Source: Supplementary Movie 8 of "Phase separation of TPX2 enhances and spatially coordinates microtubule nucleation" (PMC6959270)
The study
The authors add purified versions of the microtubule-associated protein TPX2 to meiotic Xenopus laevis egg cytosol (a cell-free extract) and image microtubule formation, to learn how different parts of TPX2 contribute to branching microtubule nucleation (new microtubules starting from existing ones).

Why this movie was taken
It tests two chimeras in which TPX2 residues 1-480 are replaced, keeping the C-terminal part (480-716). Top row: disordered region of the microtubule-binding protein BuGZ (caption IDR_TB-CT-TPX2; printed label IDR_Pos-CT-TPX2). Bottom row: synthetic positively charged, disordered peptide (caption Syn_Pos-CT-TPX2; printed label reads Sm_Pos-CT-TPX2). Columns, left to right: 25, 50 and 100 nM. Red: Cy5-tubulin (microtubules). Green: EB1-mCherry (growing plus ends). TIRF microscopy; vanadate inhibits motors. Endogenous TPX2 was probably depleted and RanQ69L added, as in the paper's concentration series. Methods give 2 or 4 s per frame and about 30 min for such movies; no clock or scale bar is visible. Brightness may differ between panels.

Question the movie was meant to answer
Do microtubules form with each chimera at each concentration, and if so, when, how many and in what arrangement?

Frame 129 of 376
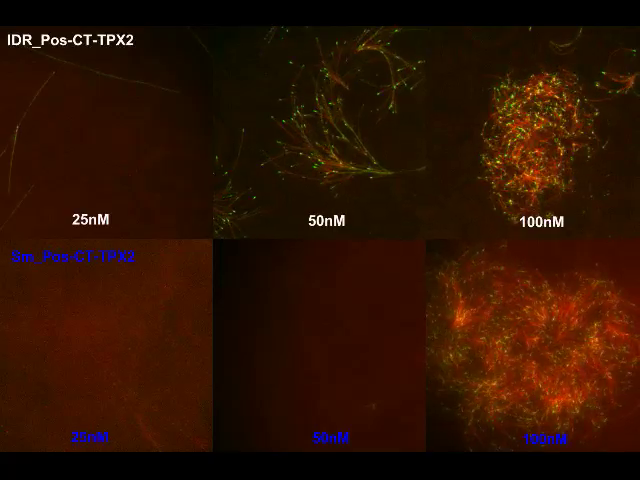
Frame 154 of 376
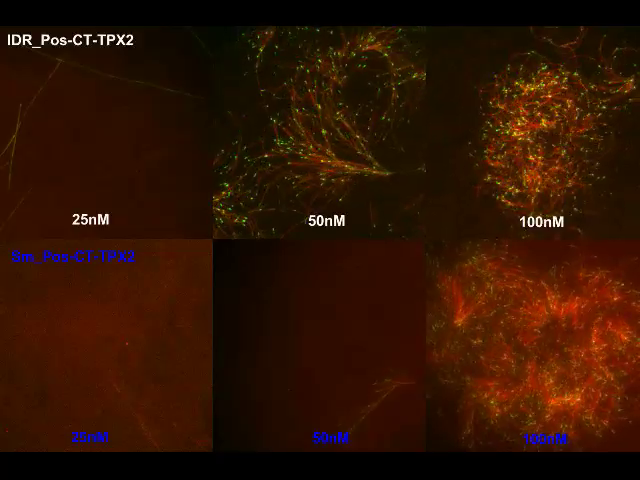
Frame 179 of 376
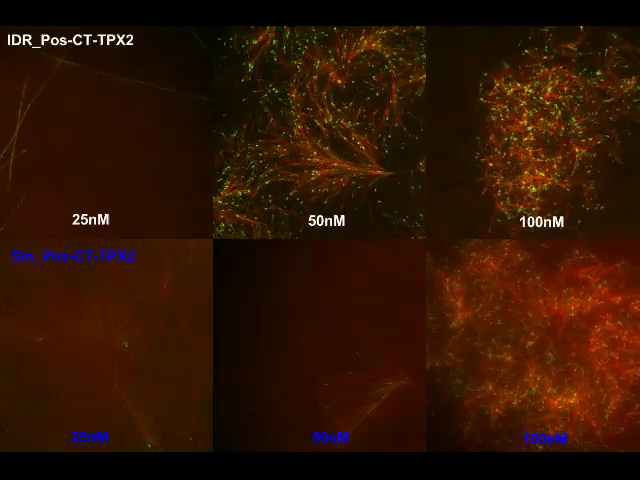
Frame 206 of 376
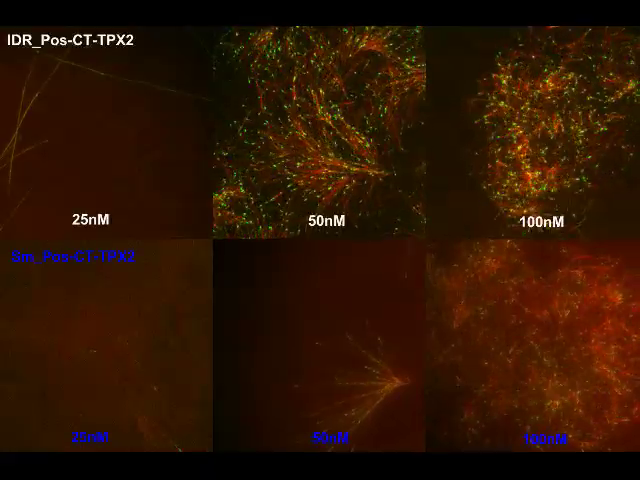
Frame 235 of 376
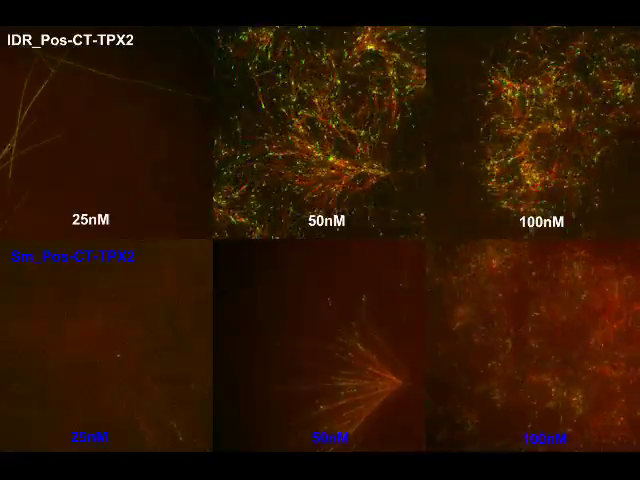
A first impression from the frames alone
The dense network stops spreading at a nearly fixed rim while many plus ends remain. Seen: the side of the mass away from its neighbour stays at almost the same place from about frame 108 to 290, although EB1 spots are numerous throughout and the cytosol beyond is almost empty. At 50 nM, BuGZ networks invade their surroundings over much of the same time. Established knowledge: autocatalytic nucleation with dynamic microtubules can give either expanding or size-limited networks, depending on growth, catastrophe and nucleation rates. Inference: at 100 nM, plus ends may be too short-lived, or locally too starved of a factor, to carry lattice outward, so higher nucleation would give a smaller and denser structure. This goes beyond the notes' remark that the network expands little, because it suggests a switch from a travelling to a standing front.

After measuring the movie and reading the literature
One side of a filament network stops spreading
In frog egg extract, one side of a self-multiplying microtubule network stays in place for many minutes although tips there still grow outward; the cause is untested, and the same halt was clear beside an empty area in one of four comparison panels.

A branching network multiplies because existing microtubules seed new ones. It spreads only if microtubules near its edge seed successors further out before they vanish. The first reader saw a BuGZ-chimera network at 100 nM stop at a fixed rim and proposed a dose-driven switch from a travelling to a standing front.

The main limits come first. This is one network in one field per dose. No tubulin, TPX2 or depth measurement exists, so the cause is untested.

The fixed rim is real on one side. The left edge reaches x=62 px at frame 108 and stays at 55-62 to the end; three thresholds agree within 56-66. At 4 s per frame, inferred from the time axis of Supplementary Fig 6G, that is about 18 minutes. Other sides kept moving until frames 171-201. Total area peaked at frames 160-185 and then shrank.

At 50 nM the network filled half its panel by frame 185 and then nearly stopped, creeping on slowly. So the contrast is of degree, not a demonstrated switch.

Among other networks, one of four panels measured, CT-TPX2 at 1000 nM, shows a stalled edge beside a void; three kept spreading.

At the stalled rim, 192 of 262 plus-end tracks head outward and 23 inward. They move about 2 px per frame, like those elsewhere. Their runs are short, but no shorter than in the rest of the panel. Runs are shorter at 100 than at 50 nM (90th percentile 13.4 against 17.0 px in frames 210-294, intervals separate). This supports the first reader's short-lived plus ends, in one field per dose.

Several results speak against run length as the whole cause. Runs at 100 nM were already short while other sides spread. NoIDR_TB has still shorter runs and keeps spreading. CT-TPX2 500 nM shows no steady fall, and its area still rises after its count levels. My late counts fall at 100 nM where the paper's curve rises slowly.

My preferred reading, at even odds, is bounded autocatalytic growth that saturates, with curled founders helping to decide which side stops first. Normal speed argues against severe tubulin shortage.

The paper plots the number plateau (Supplementary Figs 5F, 6G, 7F) but I found no edge position. Stationary fronts and bounded branched networks are known. What remains new is a late one-sided halt in two fields, so I score this as a new case of a known kind.

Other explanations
1. Dose switch to a standing front (first reader). For: runs are shorter at 100 than 50 nM with separate intervals (frames 130-170: 14.1 [13.4-16.7] v 19.9 [18.3-22.9]; 210-294: 13.4 v 17.0), and 50 nM creeps on while 100 nM retreats. Against: one field per dose, 50 nM also mostly stops, and the 100 nM mass spreads elsewhere until frames 160-185. 0.15.
2. Founder geometry: curled founders make some sides stop first; the 50 nM fan also leaves a void behind its minus-end vertex. Against: rim tracks do point outward. Not separately tested. 0.2.
3. Plus ends leave the illuminated layer. Against: rim runs (median 6.4-8.9 px) resemble whole-panel runs (7.5-8.2), though rim groups hold only 16-28 tracks. Not excluded. 0.1.
4. Illumination, threshold or codec artefact: mild red fall at left, 39 v 50; edge the same at three thresholds and at refresh frames. 0.05.

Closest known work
Nearest: PMC6519983 (opened at passages): branched networks in the same extract system, growth 8.3 um/min, mean length reaching a steady value, 'bounded growth regime'. Left as new: a late, one-sided edge halt beside empty cytosol, in one BuGZ field and one CT-TPX2 field.
PMC5207775 (opened at passages): autocatalytic asters with stationary or travelling fronts and arrest on perturbation. Same principle; there, more nucleation favours expansion, opposite to the dose idea.
PMC5814149 (opened at passages): size limited by active nucleators; RanQ69L restarted growth there, while here RanQ69L is probably already present.
PMC6959270 (source, opened): count plateau only.

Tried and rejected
Duplicate frames: none (minimum difference 0.24). Codec freezing: same edge at refresh frames, one outlier. Threshold: same edge and area trend at three levels. Bleaching: steady comet amplitude at 100 nM. Slower growth at 100 nM: speeds near 2 px/frame at both doses. Inward polarity: only 23 of 262 rim tracks. Positive control: the same area measure sees spreading in CT500 (0.05 to 0.63) and NoIDR_TB 1000 (0.14 to 0.63). Not usable: void edge at lower right in 50 nM; first tracking run (memory). The Syn_Pos 100 nM panel fades in contrast, and was not used for edges.

